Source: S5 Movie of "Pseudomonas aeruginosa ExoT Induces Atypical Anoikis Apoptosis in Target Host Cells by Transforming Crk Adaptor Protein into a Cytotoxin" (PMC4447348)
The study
The authors infect cultured mammalian cells with Pseudomonas aeruginosa and test whether the host adaptor protein Crk has a role in how the injected bacterial protein ExoT affects cells. ExoT has a GAP domain and an ADP-ribosyltransferase (ADPRT) domain.

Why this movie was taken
It shows mouse embryonic fibroblasts lacking Crk (Crk-/-), transfected with empty GFP vector (pGFP) as the control for cells given CrkI back. Green is GFP and marks transfected cells; red is propidium iodide, which enters dying or dead cells and stains nuclei. Phase images were left out. Three panels, left to right, all infected at about 10 bacteria per cell: ΔU (lacks exoU, delivers ExoT); ΔU/T(G-A+) (ExoT with mutant GAP but working ADPRT); pscJ (secretion mutant, cannot deliver ExoT). One image every 15 min at 200× magnification; the printed clock runs from 0 to about 15 h. No scale bar is visible in the frames supplied.

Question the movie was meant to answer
What happens to GFP-expressing cells without Crk during infection with each strain, do they take up propidium iodide, and if so when?

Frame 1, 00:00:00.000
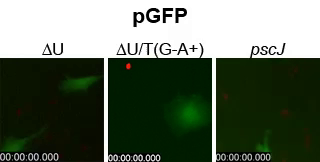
These fibroblasts live by gripping their substrate: integrin adhesions anchor the actin cytoskeleton and send survival signals. Crk normally relays part of that signal, linking phosphorylated p130Cas and paxillin to activators of Rac and Rap1. These cells lack Crk, and the empty vector restores only GFP.

Pseudomonas that can assemble a type III secretion needle inject ExoT into the host cytosol. There, as known from other work, its GAP domain switches off Rho-family GTPases, while its ADPRT domain modifies Crk proteins. ΔU delivers both activities and ΔU/T(G-A+) only a working ADPRT; pscJ delivers neither, so it shows what bacteria do without injection. The comparison therefore asks whether ExoT, particularly its ADPRT, can still kill when Crk is missing.

At time zero the GFP-expressing cells are intact and adherent. The two under ΔU are elongated with tapering processes, the one under ΔU/T(G-A+) is broadly spread, and the one partly in view under pscJ extends a process. So Crk loss has not abolished spreading. All retain GFP and none has a propidium-iodide-stained nucleus, which argues for sealed membranes. The compact stained nucleus near the spread cell belongs to a separate, GFP-negative cell that is already dead, probably background death from culture or transfection.

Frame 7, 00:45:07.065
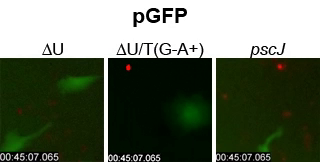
The fibroblasts are still alive and remodelling their shape, so within 45 minutes infection has not broken the membrane of any GFP-expressing cell: all keep GFP and none has a propidium-iodide-stained nucleus. Under pscJ, where no ExoT can enter, the cell lengthens and bends its process, most clearly after 30 minutes. Protrusion therefore continues without Crk, probably because Rac is activated through other routes, perhaps the related adaptor CrkL.

Under ΔU, the upper cell loses a thin side projection between 15 and 30 minutes and its outline smooths, while the lower cell's long process persists and extends slightly. ExoT's GAP activity could cause such a retraction, but ordinary fibroblast turnover could too, so this is not yet evidence of intoxication. The ΔU/T(G-A+) cell stays spread.

A propidium-iodide spot strengthens under pscJ away from the GFP-positive cell. It is probably an untransfected cell dying, and would show that some death occurs without injection, though a dead cell settling into focus could look similar.

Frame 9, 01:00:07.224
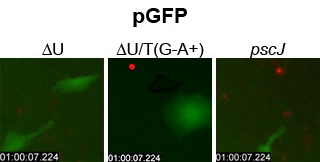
At one hour the Crk-deficient fibroblasts are still alive and still able to push out protrusions, even where ExoT can be delivered. Under ΔU, the upper cell extends its blunt end, away from its long taper, into a new point, and the lower cell keeps its long process. This regrowth weakens the idea that the earlier loss of a side projection was intoxication; ordinary protrusion turnover now fits better. Either too little ExoT has entered to shut down Rho-family GTPases, or its GAP activity has not yet overcome local actin assembly.

The ΔU/T(G-A+) cell remains broadly spread with angular margins, so its adhesions probably still hold. Its apparent gain in GFP and area comes with a brighter background, so it need not mean growth or expression. The pscJ cell keeps its process, slightly straighter.

No GFP-expressing cell has taken up propidium iodide. The brightest stained nuclei under ΔU/T(G-A+) and pscJ shift position, as loosely attached dead cells would.

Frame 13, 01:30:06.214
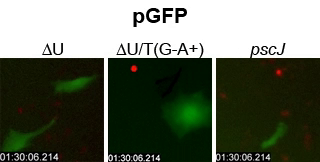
The Crk-deficient fibroblasts are still remodelling and, under pscJ, probably migrating. That cell's body advances into its process, first broadening it by 1:15, and by 1:30 the whole cell is a short, blunt-ended strip clear of the clock that partly hid it. The tip barely advances, so the rear has probably released and been pulled in by actomyosin contraction while front adhesions held. Motility without Crk or injected ExoT again suggests that another adaptor can support adhesion turnover.

Under ΔU, the upper cell's new point is gone by 1:15, and its blunt end is forked by 1:30. The lower cell keeps its process, now thinner at the tip. Such reversible edge changes do not yet look like the sustained collapse expected if Rho-family GTPases were shut down.

The ΔU/T(G-A+) cell stays spread with angular corners, so ADPRT activity, if delivered, has not detached it. No GFP-expressing cell takes up propidium iodide; faint spots elsewhere stand out mainly because background has fallen.

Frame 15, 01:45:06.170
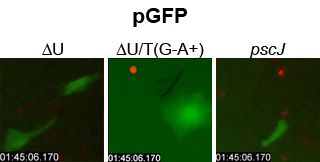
The upper ΔU fibroblast pulls in one end while keeping its grip at the other. Its forked blunt end withdraws by roughly a quarter of the cell's length in 15 minutes, while the opposite taper holds and reaches slightly farther. Adhesions at the blunt end probably released and actomyosin drew the cytoplasm forward, as in a migrating cell's rear. Early ExoT GAP activity could also weaken adhesions, but it would more likely make both ends retract, and the neighbouring ΔU cell keeps its long process.

Under pscJ, the leading end broadens and edges forward while the trailing end narrows to a tail, which strengthens the case for polarised migration without Crk or injected ExoT.

The ΔU/T(G-A+) cell keeps its broad, angular spread; the GFP-channel background rises across the whole panel, so its brightening does not show more GFP. No GFP-expressing cell has taken up propidium iodide, so their membranes still appear sealed at 1:45.

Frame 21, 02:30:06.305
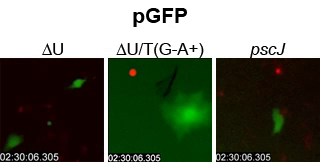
The ΔU fibroblasts are now losing their spread shape, the first sustained change consistent with ExoT intoxication. The upper cell gathers its cytoplasm into a compact body by 2:00, with thin extensions left at its ends at 2:15. The lower cell's process thins and forms a GFP-filled bulb at its tip by 2:15, and its body looks smaller by 2:30. At 2:30 only the two bodies and the bulb stand out. Dim GFP levels fall to black across this panel, so a process too faint to show could still join the bulb to the cell, and pinching-off cannot be claimed. ExoT's GAP activity probably collapsed the actin and adhesions that hold these cells out, which would not need Crk. The upper cell's withdrawal at 1:45, which I read as migration, was more likely the start.

Under pscJ, the cell instead thins and reels in its tail while its front advances, completing a migratory step. The ΔU/T(G-A+) cell stays spread, which fits a need for GAP activity, though this is one cell. No GFP-expressing cell has a propidium-iodide-stained nucleus, so the ΔU collapse is not yet lysis.

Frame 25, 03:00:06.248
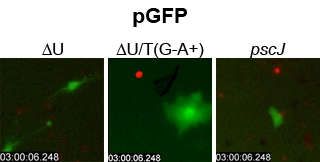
The ΔU fibroblasts have pulled their cytoplasm into small bodies but remain tethered by thin processes. By 2:45 long, faint extensions run from both ends of the upper cell, and a continuous thread joins the lower cell to the GFP-filled bulb, so the bulb is still part of that cell. The lower cell's body has moved away from the bulb, which stays fixed in place, and bears fine spikes and branches by 3:00. Membrane tethers left at surviving adhesions while the body retracts would explain this shape, with the bulb probably marking one such adhesion; in other cells loss of Rho-family GTPase activity produces a similar branched form. ExoT's GAP activity remains the likely cause, but the shape is a partial collapse, not detachment.

The ΔU/T(G-A+) cell stays broadly spread, its corners standing out as background falls. The pscJ cell shortens into a wedge as one end draws in, probably continued motility. No GFP-expressing cell shows a propidium-iodide-stained nucleus.

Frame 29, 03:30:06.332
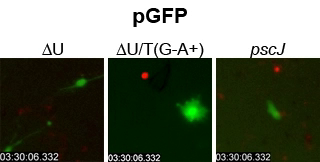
The ΔU/T(G-A+) fibroblast is now losing its spread too. By 3:15 its broad margins have drawn in on all sides, and by 3:30 it is a compact body fringed with short spikes, plus one knobbed process probably still held by an adhesion. Its centre brightens while the background falls, as expected if the cytoplasm is piling up into a thicker cell. My earlier reading that its spread state pointed to a need for GAP activity is therefore weakened. ADPRT acting on a target other than Crk, or a bacterial effect independent of ExoT, could cause this. Rounding for mitosis, which also leaves retraction fibres, is equally possible.

Under ΔU, the upper cell's compact body shifts along its tethers, and the lower cell stays thread-like and branched, so partial collapse persists without detachment. The pscJ cell re-elongates from its wedge, still reshaping normally. No GFP-expressing cell has a propidium-iodide-stained nucleus, so contraction has not become membrane failure.

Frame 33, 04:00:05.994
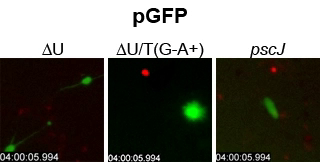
The ΔU/T(G-A+) fibroblast continues to round up, so the loss of spreading at 3:30 was not a brief edge fluctuation. Its knobbed process is gone by 3:45 and its spikes shorten. By 4:00 it is a compact body still fringed by faint, short projections, probably retraction fibres, so it is contracted but not free. The cell has probably released most of its peripheral adhesions while cortical actomyosin pulls it in. Mitosis would normally lead to division or respreading within about an hour or two; continued rounding would favour injury, through ADPRT or another bacterial effect.

The ΔU cells remain partly collapsed but tethered. The upper body slides along its process and becomes more compact. The lower body gathers up and starts to move back toward its bulb along the thread that still joins them, so some adhesions still hold and can be pulled against.

Under pscJ, the cell lengthens and shows a thin tail at 3:45, then becomes a smooth rod, consistent with continued remodelling. The faint propidium iodide spot beside its end lies outside the cell. No GFP-expressing cell has a stained nucleus at four hours.

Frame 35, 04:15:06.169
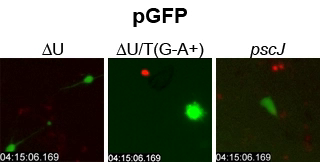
The ΔU/T(G-A+) fibroblast stays contracted but is still attached: short spikes and small knobs ring its compact body, probably retraction fibres on remaining adhesions, though some could be small blebs. The body itself is a little narrower than at 4:00, so contraction is still going on. It has neither divided nor respread about an hour after contraction began, which is still too early to separate mitosis from injury.

Under ΔU, the lower body rounds up as its side spikes shorten, and the upper body slides slightly farther along its tether. Both keep long threads, so collapse continues slowly around a few surviving anchors.

The pscJ cell turns from a rod into a wedge, fanning out one end and tapering the other, as a repolarising cell would. A second propidium-iodide spot appears beside the bright one nearby, either another dead cell or a fragmenting nucleus. No GFP-expressing cell has a clearly stained nucleus.

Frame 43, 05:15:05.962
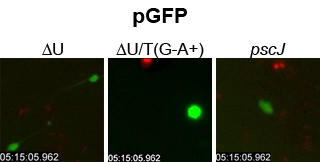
The ΔU/T(G-A+) fibroblast keeps rounding up, losing its spikes and knobs progressively until by 5:15 it is a compact body with only slight corners. The darker background may hide the finest fibres, but the trend runs through the whole hour, so the last peripheral attachments are probably being released or resorbed. About two hours after contraction began it has neither divided nor respread, which tips the balance from normal mitosis toward injury or a mitotic arrest. It keeps bright GFP and has no propidium-iodide-stained nucleus, so rounding precedes any membrane failure by hours.

Under ΔU, the upper body slides farther along its tether and the lower becomes a smoother oval. Their threads fade at 4:45 but are visible again afterwards, so collapse remains partial.

The pscJ cell broadens with a ragged edge, tapers again at 5:00, then shortens to an oval. This still fits motility, although early rounding is possible. No GFP-expressing cell shows a stained nucleus.

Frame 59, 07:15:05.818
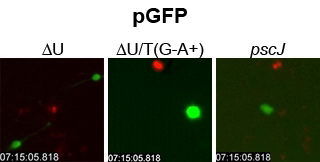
The Crk-deficient fibroblasts stay contracted but alive, so losing shape has not committed them to rapid lysis. The ΔU/T(G-A+) cell settles from a slightly cornered body into a smooth, bright sphere and neither divides nor respreads. Four hours after contraction began, normal mitosis is unlikely; injury or mitotic arrest fits better. Its retained GFP and unstained nucleus show that the membrane still holds.

Under ΔU, both bodies become more compact, and the lower one creeps toward its bulb along a thread that still connects them, probably reeled in by residual contraction against that anchor. A compact propidium-iodide spot brightens near the bulb between 6:45 and 7:15. It lies outside both GFP-expressing cells, so it is probably an untransfected cell dying or a dead one settling there.

The pscJ cell lengthens by 5:45, shortens by 6:15, then stays a short, blunt oval for an hour. Its motility has probably slowed, and without injection this points to stress from bacterial growth or secreted products, or simply a pause.

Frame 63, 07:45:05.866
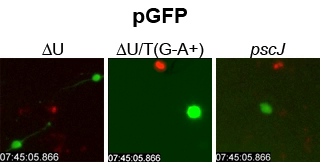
The Crk-deficient fibroblasts hold their contracted state, and none moves toward lysis. The ΔU/T(G-A+) cell remains a bright sphere of constant size for the whole half hour. A leaking membrane should let soluble GFP escape and propidium iodide in, and neither is seen, so the cell is rounded but sealed about four and a half hours after contraction began.

Under ΔU, both bodies stay in place and their threads persist, looking clearer as contrast improves, so the last anchors probably still bear tension. The lower body's creep toward its bulb has paused. The stained spot near the bulb persists without spreading to either cell.

The pscJ cell becomes briefly angular at 7:30, then rounder by 7:45. It still reshapes but sends out no long process, which weakly favours early rounding over a simple pause. Since no ExoT can enter it, shape loss alone is a poor sign of ExoT action.

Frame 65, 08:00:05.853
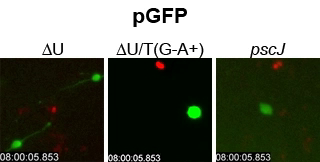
The Crk-deficient fibroblasts remain contracted but sealed at eight hours, with no visible step toward lysis. The ΔU/T(G-A+) cell keeps the same size, place and bright GFP, and no propidium-iodide-stained nucleus appears in it; only the background drops. Because its GFP signal looks saturated, a modest leak could go unseen, so the missing nuclear stain is the better evidence that its membrane holds. About five hours of rounding without lysis suggests that losing adhesion is not by itself quickly lethal here.

Under ΔU, both bodies stay put and the lower one is still joined to its bulb, so the remaining anchors probably still hold.

The pscJ cell draws out small points at opposite ends after looking rounder at 7:45. The change is small, but it weakens my leaning toward early rounding: the cell is probably still making short protrusions, as a paused but living fibroblast would.

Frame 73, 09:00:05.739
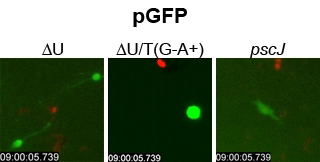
The pscJ fibroblast comes out of its pause and spreads again, showing that a Crk-deficient cell can still rebuild its shape nine hours into infection when no ExoT can enter. The short points seen at 8:00 lengthen, first into a lobe and a taper at 8:15, then steadily until by 9:00 the cell is a spindle with thin processes at opposite ends. Renewed actin protrusion and new adhesions at both poles probably drive this. My suggestion of early rounding at 7:45 therefore looks wrong; the compact phase was reversible.

No such recovery appears where ExoT can be delivered. The ΔU/T(G-A+) cell stays compact, nearly six hours after contraction began. Under ΔU, the upper body stays put, but the lower body resumes its slow approach to its bulb, shortening the gap by about 6% in the hour. It therefore still pulls on that anchor without re-extending, so residual contractility outlasts spreading. That contrast makes injected ExoT a likelier cause of lasting contraction, though with so few cells it is not proof. No GFP-expressing cell has a propidium-iodide-stained nucleus, so contraction remains separate from lysis.

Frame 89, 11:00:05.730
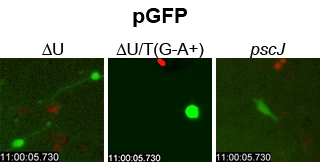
The Crk-deficient fibroblasts settle into a near-steady state between 9 and 11 hours, with the contracted cells still sealed. Under pscJ, the spindle persists, though its longer taper draws in slightly by 10:00 and its opposite end keeps changing outline. Its adhesions evidently hold, so the recovery was lasting even as protrusion slowed.

Under ΔU, the lower body stops advancing toward its bulb by about 9:30, loses its short outer taper and becomes a smoother oval, still joined to the bulb. The upper cell's tether shows a fixed bend, which could already be made out earlier; its dim outer part simply shows better from 10:45. A thread that stays straight on both sides of one stationary bend is probably pinned to the substrate there, so this is a further anchor rather than a loss of tension.

The ΔU/T(G-A+) cell stays intact about eight hours after contraction began, but its round outline gains a corner that stands clearly out by 11:00. That side is probably held by, or pulling on, an attachment. No GFP-expressing cell develops a propidium-iodide-stained nucleus. The stained spot near the ΔU bulb starts to turn diffuse, probably dead material breaking down or drifting out of focus.

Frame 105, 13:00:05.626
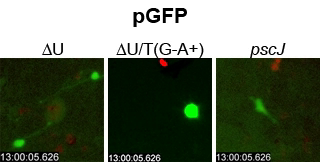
The Crk-deficient fibroblasts stay sealed through 13 hours, even those that have been contracted for most of the infection. The ΔU/T(G-A+) cell keeps its bright GFP and shows no propidium-iodide-stained nucleus almost ten hours after contraction began. Its one corner persists and faint short fibres radiate from it, so it probably keeps a few attachments rather than sitting loose.

Under ΔU, both bodies barely move and the upper thread can be followed past its bend to the far GFP-positive dot. Beside the lower cell's bulb, the propidium-iodide spot swells where it lies, from about 11:15, into a round, cell-sized haze. Its stain spreads and peaks near 11:45, then fades, while signal in the GFP channel, absent there at 10 hours, keeps rising. Growth in place fits a dead cell swelling as its membrane fails better than one drifting in. Because it had no GFP before, it is probably an untransfected cell, the late signal probably being autofluorescence. It is not the tethered cell lysing, because that cell's body stays bright and unstained.

The pscJ cell gathers its cytoplasm centrally while its lower taper thins and its upper process lengthens slightly by 13:00. It is still reshaping and holding on at both ends.

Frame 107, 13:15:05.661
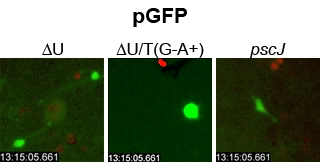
The Crk-deficient fibroblasts change little in these 15 minutes, and every GFP-expressing cell still appears sealed. The ΔU/T(G-A+) cell keeps its size, place and persistent corner, which supports a remaining attachment, and no propidium-iodide-stained nucleus appears in it about ten hours after contraction began. The rise in background around it is not GFP leaking out, because it covers the whole panel.

Under ΔU, both bodies and their threads hold. A faint propidium iodide spot near the upper body becomes brighter and more compact, but it lies clear of that body and its tether. It is probably an untransfected cell's nucleus taking up more dye, or dead material coming into focus, so it does not count as death of a tracked cell.

The pscJ cell stays a spindle; its lower taper looks fainter mid-length, but its tip stays in place, so a real withdrawal is not yet evident.

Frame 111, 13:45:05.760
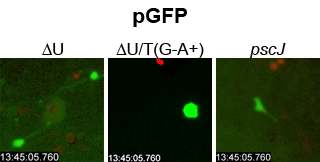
The Crk-deficient fibroblasts hold their separate states through this half hour, and none moves toward lysis. The ΔU/T(G-A+) cell stays contracted at nearly the same size, with its corner still present at 13:45 when the background drops sharply. That makes glare an unlikely source of the corner and supports a small remaining attachment. Its GFP stays bright and no propidium-iodide-stained nucleus appears, about ten and a half hours after contraction began.

Under pscJ, the cell keeps a continuous taper that is thin but intact to its tip by 13:45. The mid-length fading at 13:15 was therefore probably poor contrast rather than withdrawal. Its opposite end looks slightly more angular, at most a minor edge adjustment in a cell still anchored at both ends.

Under ΔU, both bodies remain compact and unstained on their threads. The stained spot beside the upper body persists as a separate object, so it still does not mark death of that cell.

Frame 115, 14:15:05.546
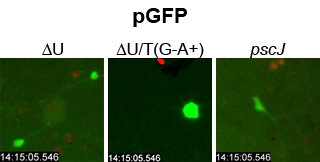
The Crk-deficient fibroblasts do not visibly change state in this half hour, and none shows membrane failure at 14:15. The ΔU/T(G-A+) cell keeps its size, place and corner while the background climbs, so its small remaining attachment probably still holds. The stronger glow around it rises with that background and is not good evidence of GFP leaking. Its GFP is saturated, but strong nuclear propidium iodide should still show through the merged signal, and none does, about eleven hours after contraction began.

Under ΔU, both bodies stay compact and unstained. Their threads look fainter by 14:15 as contrast drops, but can still be followed, so there is no sign of release. Under pscJ, the cell keeps its spindle shape and full taper, so its adhesions hold at both ends.

This stability suggests that, without Crk, these cells can stay contracted for many hours without lysing. Propidium iodide exclusion shows a sealed membrane, however, not full health, and only three ExoT-exposed cells are followed here.

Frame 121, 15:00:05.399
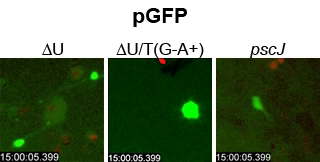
The Crk-deficient fibroblasts reach 15 hours without visible lysis: every followed cell keeps GFP and lacks a propidium-iodide-stained nucleus. The ΔU/T(G-A+) cell remains contracted, its corners and short edge fibres still suggesting a few attachments.

Under pscJ, the tip of the longer taper shifts inward by about a seventh of the cell's length by 14:45, while the body edges the other way and broadens. The cell therefore keeps nearly the same length and probably slides or re-anchors its trailing tip, still motile at the end.

Under ΔU, both tethered bodies hold. A new propidium iodide spot appears by 14:30, well away from them. The one near the upper body fades into a round, cell-sized haze with rising GFP-channel signal, the sequence the dead cell beside the bulb went through. These are probably untransfected cells dying where they sit, so some Crk-deficient cells may lose membrane integrity under ΔU.

For the tracked cells, ExoT delivery goes with lasting contraction but not membrane failure. That fits ExoT needing Crk to kill, but the test is whether restoring CrkI brings death back; GFP-negative deaths and the few cells followed limit the claim.

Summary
Fibroblasts keep their shape through adhesions linked to actin, and these also carry survival signals. ExoT attacks this system: from other work, its GAP domain turns off RhoA, Rac1 and Cdc42 (PMC6145893), and its ADPRT domain modifies Crk proteins and, in vitro, actin (PMC9787417). These cells lack Crk, yet at 0 h they were attached, and the two ΔU cells and the ΔU/T(G-A+) cell were spread or elongated. Under ΔU, both cells contracted from about 1:45–2:30 into small bodies tethered by long threads, which persisted to 15 h. One body reeled itself more than a quarter of the way toward its anchor between 3:30 and about 9:00, then stopped. Under ΔU/T(G-A+), one broadly spread cell contracted from 3:15, was compact by 5:15, and neither divided nor respread; from about 9 h it gained a corner, probably an attachment. Under pscJ, one cell migrated, shortened, spread again by 9:00 and was still reshaping at the end. Every followed cell kept GFP and lacked a propidium-iodide-stained nucleus, so contraction did not progress to detectable membrane failure.

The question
GFP-expressing Crk-deficient cells contracted and stayed contracted under both ExoT-delivering strains, while the pscJ cell kept reshaping. None visibly took up propidium iodide by 15 h, so there is no uptake time to report. The frames at 2:30, 5:15, 11:00 and 15:00 show this. The paper's companion movies supply the comparison. With CrkI restored (S6), two cells under ΔU and one under ΔU/T(G-A+) also contracted first, then lost GFP and showed stained nuclei within single 15-minute steps at about 6:00, 8:30 and 7:00. An uninfected Crk-/- GFP cell (S7) kept spreading and migrating for nearly 20 h. So contraction does not need Crk, while membrane failure within 15 h goes with its presence. The answer is clear for these four cells and only partial for the strains: two cells under ΔU and one in each other panel. Propidium iodide misses early apoptosis, and slower death after 15 h is not excluded.

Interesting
First, the ΔU/T(G-A+) cell lost its spread shape without Crk or working GAP. CrkL and actin are candidate ADPRT targets, since ExoT modifies both in vitro and this impairs actin polymerisation (PMC9787417); mitotic arrest or bacterial stress is also possible. Confidence is low, from one cell. Many cells infected with an ADPRT-dead, GAP-dead strain, with adhesion and mitotic markers, would test it.

Second, ΔU cells kept threads for over 12 h, whereas the ΔU/T(G-A+) cell became compact. Losing Rho-family activity may leave stable tethers at a few adhesions. The GAP domain is also reported to trigger mitochondrial apoptosis (PMC6145893), yet the ΔU cells stayed sealed, so that route may be slow here. The threads are clear; the cause is moderately uncertain. A GAP-only strain with Rho biosensors, paxillin and caspase reporters could test this.

Third, GFP-negative objects under ΔU took up propidium iodide abruptly at about 7:00, 13:00–13:15 and 14:30, and two then swelled in place into cell-sized hazes. They are probably untransfected, so also Crk-deficient, cells dying. Some death may therefore not need Crk, although a new stained spot also appeared early under pscJ. Confidence is moderate that cells died, low that ExoT caused it. Phase tracking, an uninfected control and counts of GFP-negative deaths per strain would settle it.

